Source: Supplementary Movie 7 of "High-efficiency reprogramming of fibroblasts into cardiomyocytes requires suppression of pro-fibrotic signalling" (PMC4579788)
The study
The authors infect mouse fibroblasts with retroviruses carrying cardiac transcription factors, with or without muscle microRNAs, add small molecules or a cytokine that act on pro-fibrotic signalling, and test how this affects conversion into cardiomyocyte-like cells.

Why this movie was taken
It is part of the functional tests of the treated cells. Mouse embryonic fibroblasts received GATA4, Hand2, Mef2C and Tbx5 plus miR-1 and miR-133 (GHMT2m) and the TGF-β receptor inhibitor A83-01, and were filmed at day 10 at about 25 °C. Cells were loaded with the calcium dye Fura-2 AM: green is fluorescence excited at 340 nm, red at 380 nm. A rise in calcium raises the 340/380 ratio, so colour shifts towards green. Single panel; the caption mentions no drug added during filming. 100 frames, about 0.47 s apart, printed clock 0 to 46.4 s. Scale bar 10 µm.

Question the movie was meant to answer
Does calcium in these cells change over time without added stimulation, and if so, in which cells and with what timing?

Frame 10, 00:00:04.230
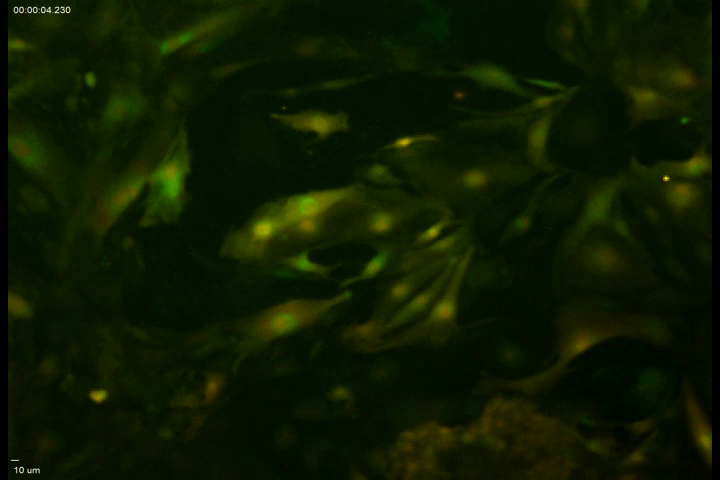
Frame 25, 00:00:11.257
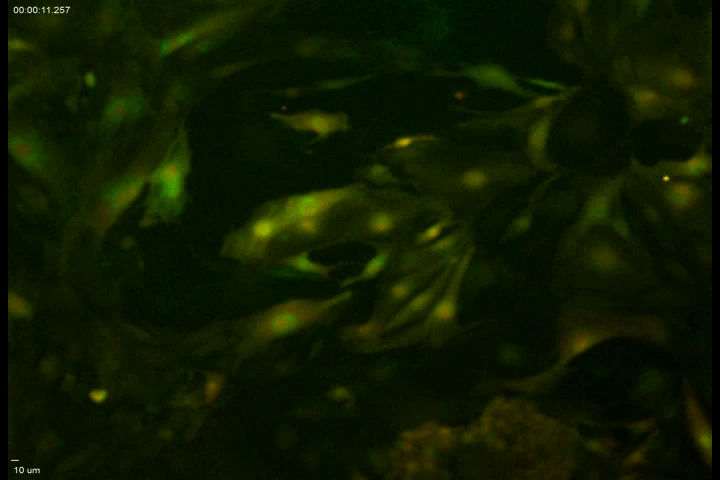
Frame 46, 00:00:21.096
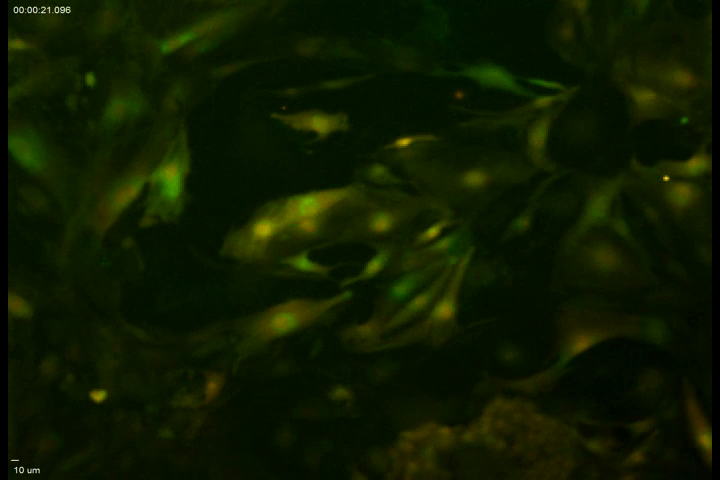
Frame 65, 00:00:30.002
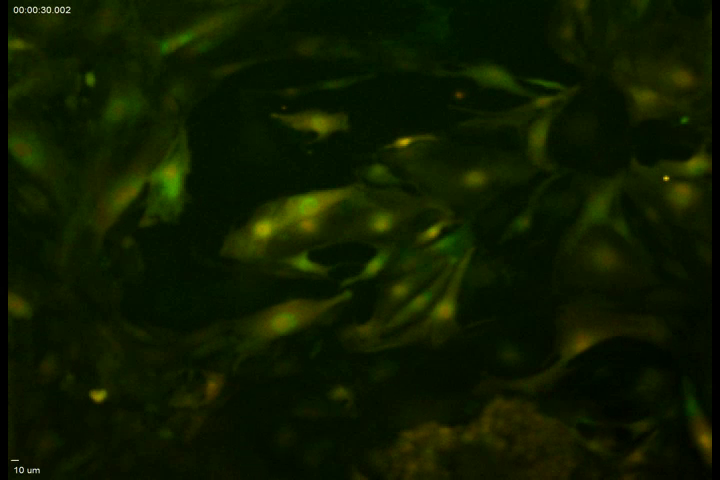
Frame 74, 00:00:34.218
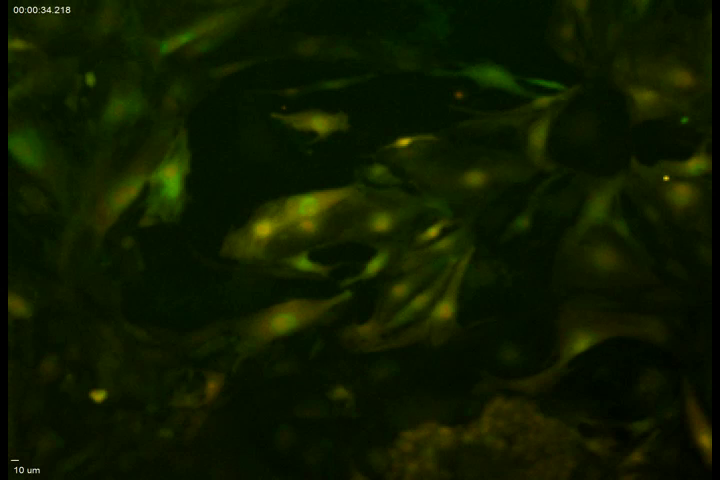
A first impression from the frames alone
Long transients have a second, later phase tied to how many cells are recruited. The kymograph shows two classes of band transient: brief ones (near 10, 13.6, 18, 30, 39 s) and plateaus (near 2, 6, 22, 35 s). In the three plateaus near 6, 22 and 35 s the 340 nm excess stays high or climbs after onset, and the rounded fan cell is bright at frames 15, 49 and 77, its only firings. At 22.5 s the band's free end peaks twice. The preceding intervals are similar, so longer rest does not obviously explain the difference. Guess: excitation returning from late-recruited cells re-triggers entry or release, an echo or micro-reentry in a patchily coupled network. A stronger common trigger is the alternative. The 2 s plateau lacks the rounded cell, so that cell is not required.

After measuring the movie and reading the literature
Strand's long calcium beats coincide with extra cells
In one patch of heart-like cells made from fibroblasts, a long strand gave calcium beats about twice as long in 4 of 11 beats, and in those 4 beats more other cells fired late than in the 7 short ones; why is untested.

The tests that would settle the cause, namely fast voltage imaging, blocking gap junctions, or removing cells, cannot be run on this movie, and the other movies opened (3 of 9) carry no calcium dye. What follows is one field, one strand and eleven beats.

Part of the culture fires spontaneous calcium transients. A bright strand on the outer edge of the central cluster fires eleven times. Seven beats last 0.96-1.29 s and four last 1.89-2.43 s, with none between. Once normal calcium decay is removed, all four long beats still receive input two frames after the start frame and none of the seven brief beats do. This late input has the same thin shape in all four, and the adjoining inner cells prolong far less, so the strand is its site.

The first reader's "second phase" needs narrowing. A separate second input appears in one of the four long beats, at 22.5 s, and by a fixed criterion only at 380 nm; the other three are prolonged rather than double.

The link to recruitment is real by class but not graded. Of 23 automatically found sites over 60 pixels from the strand, 5-11 fire late in long beats and 2-4 in brief ones (p=0.005; 0.0095 without the strongest beat). Within the brief beats cell number does not predict duration, and four long beats are too few to ask. The rounded cell joins three of four long beats and no brief beat; a fan edge cell joins all four; a slit cell is secure in three, since its weak signal in the fourth may be glare. Several other cells join brief beats without lengthening them. Longer rest may contribute (rho 0.62, p=0.054), although the longest rest preceded a brief beat.

Cause is inference. Most distant cells in the clearest beat start with or after the renewed input, too late to be its source, while the fan edge and rounded cells are early enough. A prolonged or repeated excitation of the strand itself is my first choice (40%); an echo through the neighbours is possible (20%); a later shared volley or a rest-dependent trigger are also open.

The paper reports only that transients occur and how two drugs change their frequency; Fig. 6 shows simple spikes, and connexin-43 between cells. The nearest paper opened is a model in which delayed cells beyond a non-excitable gap prolong their neighbours' beats. What is left as new is this example in directly reprogrammed cells, a small case of a known kind.

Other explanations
1. Echo or micro-reentry through late-recruited cells (20%). For: in event 47 the fan edge cell (f47-48) then the rounded cell (f49) fire before or with the renewed strand input, and 3 of 4 long beats include the rounded cell. Against: rounded cell absent in 1 of 4; rounded and strand inputs share one frame in event 47; most distant cells are too late to be the source; no separate second peak in 3 of 4.
2. Second pacemaker or shared later volley (17%). For: tip and right cells start about 2 frames after the strand in event 47, together with its renewed input, and the tip cell fires strongly in one brief beat (30). Against: rounded cell fires only within 2 frames after strand onset, 3 of 3; no regular second rhythm.
3. Stronger common trigger or rest-dependent load (15%). For: rho 0.62 with preceding interval, p=0.054; the longest-rest brief beat is the widest brief one. Against: beat 47 after 3.91 s is longest, beat 58 after 5.21 s is brief; fan400 and inner-cell amplitudes do not differ by class (p=0.46 for both).
4. Overlapping cells, one firing late (5%). For: late map narrower than early map. Against: 85% of strong late pixels in event 47 also show first input; overlap in depth not excluded.
5. Glare, codec or frame order (3%). Against: prolongation in both wavelengths, sites over 150 px away still differ (p=0.005). For: the dip in event 47 is clear at 380 nm only and the renewed input begins on a likely keyframe, though it continues at f50-51.

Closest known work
Nearest opened: PMC12407153 (Kim and Sato 2018), a model in which a non-excitable gap delays the far side, prolongs the near-side action potential and produces early afterdepolarizations through calcium-channel reactivation. Same: long beats beside delayed cells in patchy tissue. Differs: simulated rabbit tissue and voltage, no data from reprogrammed cells, delay about 0.26 s.
PMC7052815 (opened): review; afterdepolarizations add calcium entry.
PMC6773847 (opened): beat-rate variability in stem-cell clusters, only loosely related.
PMC3098708 (not available; Auerbach 2011, triggered activity and reflection in heterogeneous cardiomyocyte monolayers, title from a reference list): possibly closest experiment, unread.
PMC12259345, PMC5081362, PMC6062622, PMC4682961: abstract openings only.
Left as new: only the setting, one strand in one GHMT2m plus A83-01 culture with 4 long beats of 11 and more late-firing cells in those 4. My searches found no such report in induced cardiomyocytes.

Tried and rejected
Graded dependence on number of cells: not found within classes. Discrete second peak as a general feature: rejected, 1 of 4, at 380 nm only; my earlier statement that both channels dip was too strong. Rounded cell as required driver: rejected, absent in 1 of 4. Only the free end peaking twice: too narrow, the 380 nm double input runs along the strand. Glare from the strand as the whole explanation: rejected by sites over 150 px away, but not for the slit cell in beat 14. Early recruitment as the difference: no (p=0.57). Two-phase test in other movies: no calcium signal. Direction of travel along the strand: not resolvable at 0.47 s.

